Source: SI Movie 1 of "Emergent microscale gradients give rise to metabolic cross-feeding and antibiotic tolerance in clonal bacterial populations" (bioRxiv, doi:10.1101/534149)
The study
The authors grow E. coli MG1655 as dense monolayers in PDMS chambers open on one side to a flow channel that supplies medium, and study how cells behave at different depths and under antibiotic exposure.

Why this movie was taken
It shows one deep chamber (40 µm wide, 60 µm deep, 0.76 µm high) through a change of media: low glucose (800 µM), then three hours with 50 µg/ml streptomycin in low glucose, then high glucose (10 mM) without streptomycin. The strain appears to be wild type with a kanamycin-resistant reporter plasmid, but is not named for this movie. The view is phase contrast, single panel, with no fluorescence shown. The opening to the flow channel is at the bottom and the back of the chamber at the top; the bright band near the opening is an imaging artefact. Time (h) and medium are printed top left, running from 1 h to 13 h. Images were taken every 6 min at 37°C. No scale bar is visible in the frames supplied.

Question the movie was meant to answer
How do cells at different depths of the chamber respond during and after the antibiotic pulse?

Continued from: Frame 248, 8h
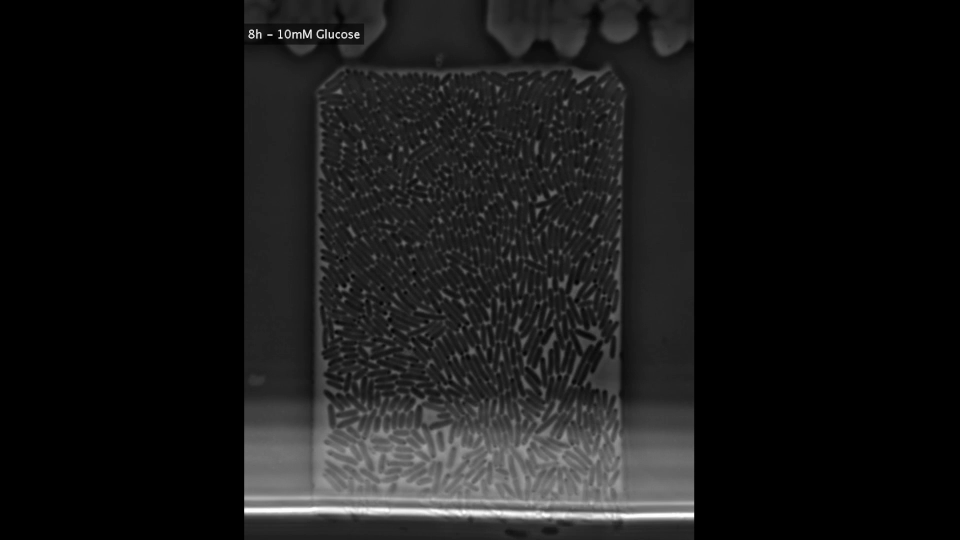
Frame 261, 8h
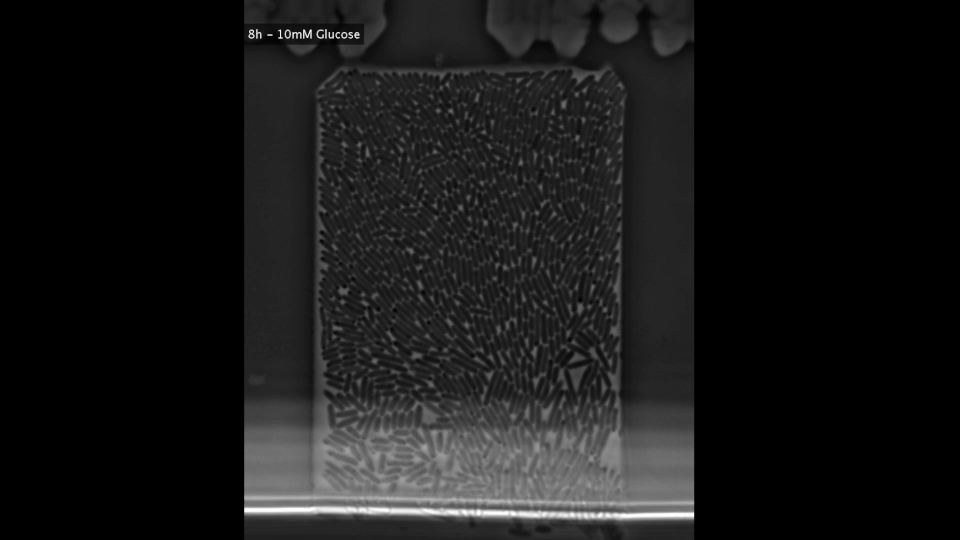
Regrowing deep cells now drive a strong stream that escapes almost entirely through the freer half of the chamber. A crosswise rod just ahead of mid-depth travels about 5 µm toward the exit in little over a quarter of an hour, while the row of rods bordering the wall clearing ahead of it travels nearly 9 µm. The distance between them grows, so the recovered rods there are probably elongating as well as being pushed, although part of the stretch comes from gaps opening.

The streptomycin-arrested cells act as a plug. Across the sideways pile and the rods in front of it, most individuals keep their place, angle and length, and a gap behind them, near the same wall, moves less than 1 µm. Rods between this wall zone and the stream slant diagonally, and probably slide around the plug toward the open side. Outward speed alone is therefore no longer a simple growth map: cells behind the plug may be growing but diverted, and a narrowed outlet speeds the stream.

Back-wall rods keep rearranging, supporting sustained recovery at depth. No lysis is evident, so the plug will probably be removed by being pushed or eroded.

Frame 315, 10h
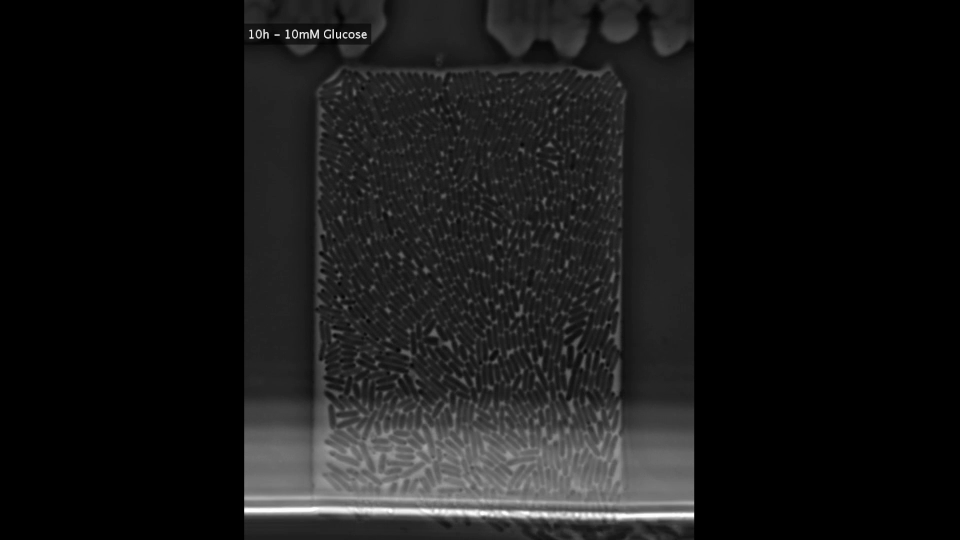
Descendants of the spared deep cells now dominate the freer half of the chamber, and growth extends right to the back wall. The large void beside the freer wall is carried to the mouth and vanishes. The front briefly loosens into scattered rods, then fills with dense files pointing mostly toward the exit, and more rods crowd the channel beyond that half. This replacement requires sustained growth, and probably division, rather than a last burst of elongation.

Near the back wall, rods look shorter and slimmer than when they first recovered and lie in a finer, denser mosaic. They are not starving again: the rear 18 µm still expands by about a third per hour, at least as fast as before. Cells that first enlarged have more probably resumed dividing, so the same growth is shared among smaller rods.

The plug persists: most of its rods keep their place, angle and length, so 10 mM glucose still has not revived them. Its inner margin is visibly replaced as incoming rods fill the neighbouring clearing, so removal by the stream is slow. A few rods in the rear of the plug begin to look paler, which could mean loss of cell contents; no cell visibly bursts.

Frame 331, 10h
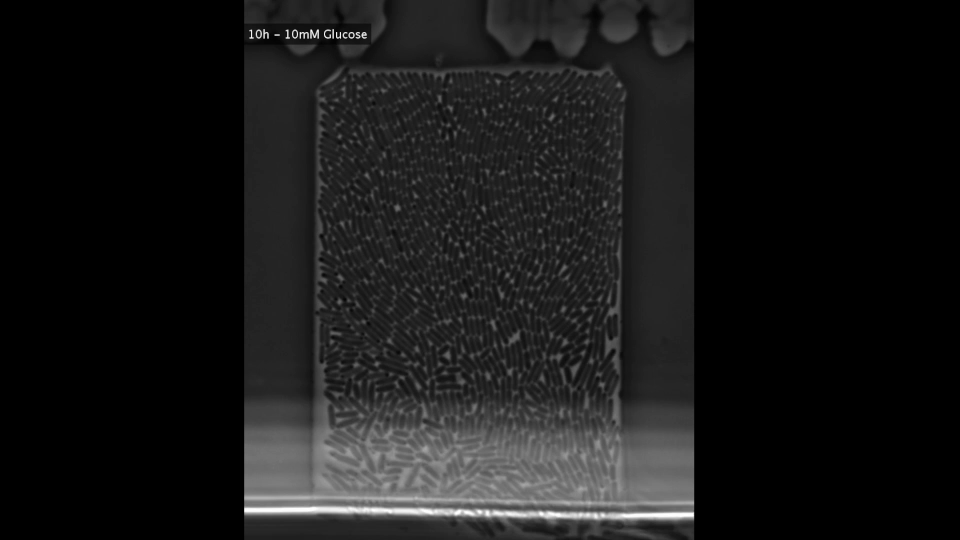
The recovered colony pushes outward from the back wall onward, with growth spread almost evenly through the rear half. A cluster of angled rods about 11 µm from the back wall advances nearly 2 µm, and another about 19 µm in moves roughly 3-4 µm. Displacement rises in proportion to depth, which is what uniform expansion of about 30% per hour gives, so these frames show no clear growth gradient there. That contrasts with the first hour, when nothing moved within 18 µm of the wall. Probably 10 mM glucose now reaches all of these cells despite the renewed front.

Rods at the central front are largely replaced. Near the freer wall, an angled stack moves only about 3 µm despite lying farther forward, and a slit opens beside it. Wall friction or sideways jamming may hold these rods back.

The streptomycin-arrested plug keeps its arrangement near the wall, with no sign of regrowth. Some of its rear rods are paler than their neighbours, a possible sign of leaking contents. At its inner edge a few rods end up crosswise, probably turned by shear between the moving stream and its stationary neighbours.

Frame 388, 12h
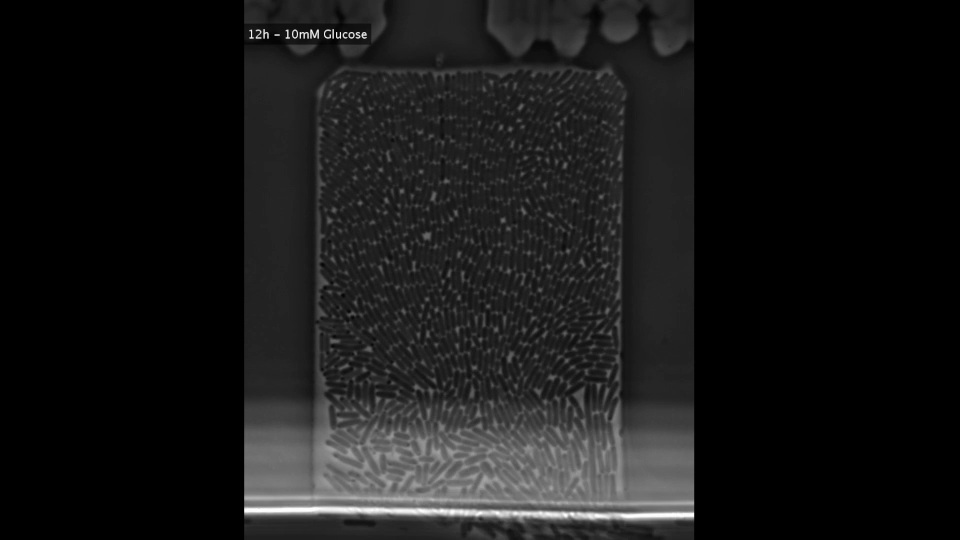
Growth of the recovered cells is now funnelled through the middle of the mouth, because a second jam forms along the freer wall. A few rods turn sideways there about two-thirds of the way to the opening. More join until they form a compact stack, which drifts outward and then slows. Compression from growing cells behind, with wall friction in front, probably turns these rods. Unlike the streptomycin-arrested plug opposite, they are newcomers, so this jam is probably mechanical.

A triangular gap persists or recurs just ahead of the stack while the loose corner beyond it fills with long, exit-facing files, moving faster than the stack. These are therefore unlikely to be simply pushed from behind; their own elongation probably contributes.

Back cells still rearrange but stay shorter and slimmer than front cells, and expansion in the rear 18 µm slows from about 25% to 20% per hour, a hint that the refilled layer again limits what reaches them. The plug shrinks: rods within about 9 µm of the wall are unmoved, but its inner rods are shifted or replaced. Several rods at its rear have turned pale while keeping their outline, as expected of dead cells losing contents, though no dye confirms this.

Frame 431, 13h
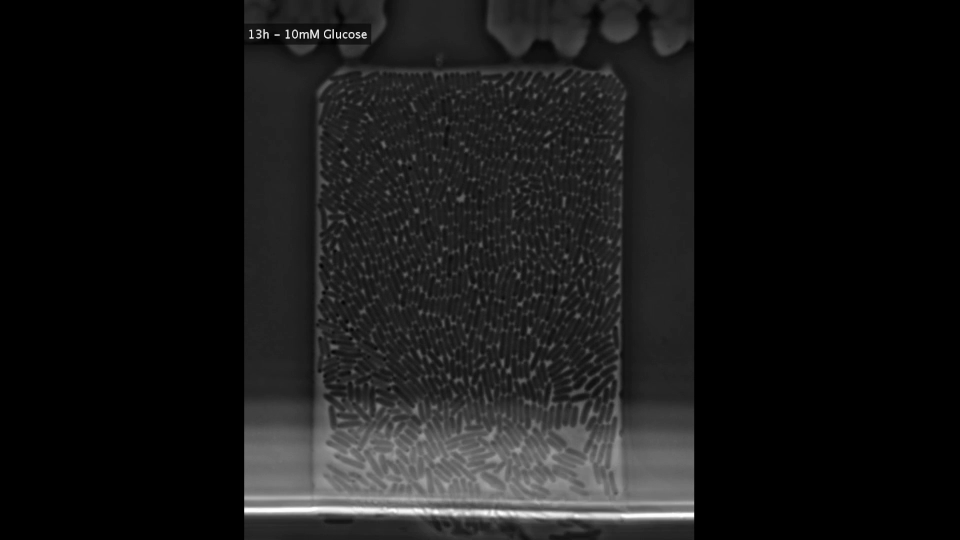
The second jam proves temporary while the core of the streptomycin-arrested plug does not, which supports a mechanical cause for the first and lasting damage in the second. Along the freer wall, the triangular gap closes and the sideways rods tilt toward the exit, yet the crosswise band stays near the same depth, so rods may be turning as they pass through it. Late in the interval the band splays, the exit-facing files beyond it break up and a broad clearing opens at that corner, probably because rods leave faster than the band resupplies them.

Rods within several micrometres of the plug's wall keep their place, while those at its rear creep forward and its inner edge turns over. More of the rear rods become pale but keep their outline, and some retain a dense end spot. These are probably dead cells leaking their contents, not cells about to recover.

The living colony also slows: outward speed 18 µm from the back wall falls from almost 4 to below 3 µm per hour, and rear cells stay short and slim. With the chamber full, glucose or oxygen may be limiting again. Progeny of the once-starved deep cells thus maintain the colony, growing more slowly than at its recovery.

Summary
Cells in this chamber share one glucose supply, so those near the opening feed first and leave less for those behind. In the first hour long rods at the front grow and spill out of the mouth, while cells within about 18 µm of the back wall do not move; the growing zone shrinks further toward the mouth for part of the second hour. Streptomycin (label from 3 h) stops the front first: within roughly the first hour outward speed no longer rises toward the mouth, while a belt around mid-depth still expands. From about 5 h, still under drug and low glucose, cells 9-18 µm from the back wall begin to grow, and after the change to 10 mM glucose the rearmost rows follow (6-7 h). By 8-10 h the rear half expands almost evenly, by about 30% per hour, and its probable descendants refill the freer half of the mouth. Near the opposite wall, many previously well-fed rods keep their place, angle and length, forming a plug that diverts the outflow and erodes slowly. From about 10 h some of these rods turn pale, and by 12-13 h the living colony's growth slows again.

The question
The response depends on depth. Front cells, fed and growing when streptomycin arrived, stop during the pulse; those left near one wall never visibly regrow in the following six to seven hours, and some lose contrast as dying cells would. Back cells, nearly static from 1 to 4 h, grow afterward and refill most of the chamber. In the companion movie of a shallower, 30 µm chamber, most of the layer keeps its arrangement during 6-8 h, whereas almost none of this deeper layer does, which supports shelter by depth. The reason is answered only partly. Starvation probably limited drug uptake: aminoglycoside entry depends on the proton motive force and is then amplified by mistranslated membrane proteins (PMC9973319). Drug level, viability and lineages are not shown here, sugar rose as the drug left, and there is no drug-free control.

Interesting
1. Dense spots appear at rod ends during streptomycin, first a few at about 4 h around mid-depth, then many by 5-6 h; rods near the back wall mostly lack them. They peak near 8 h and become rarer as the stream renews the layer. Streptomycin-induced protein aggregates are visible in phase contrast, sit at poles and are inherited by one daughter (PMC6112618), which fits; minicells, which can carry such aggregates away (PMC6147132), may account for some. Timing: sure; identity: moderate confidence. Test with an IbpA-fluorescent fusion and lineage tracking.

2. Growth starts behind mid-depth about an hour before high glucose arrives. An arrested front may let glucose through, so damage to some cells feeds others, and may also wake hungry cells while drug is still present. Timing: fairly sure; cause: moderate confidence. Test with a glucose-responsive reporter, extending streptomycin at constant low glucose.

3. Arrested cells act as an obstacle, sending growing neighbours through the freer side, and some at the plug's rear fade while keeping their shape. Diversion: fairly sure; death of the pale rods: likely but unproven. This could bias which lineages remain. Test with propidium iodide, mixed colour-tagged strains and targeted laser removal of the plug.

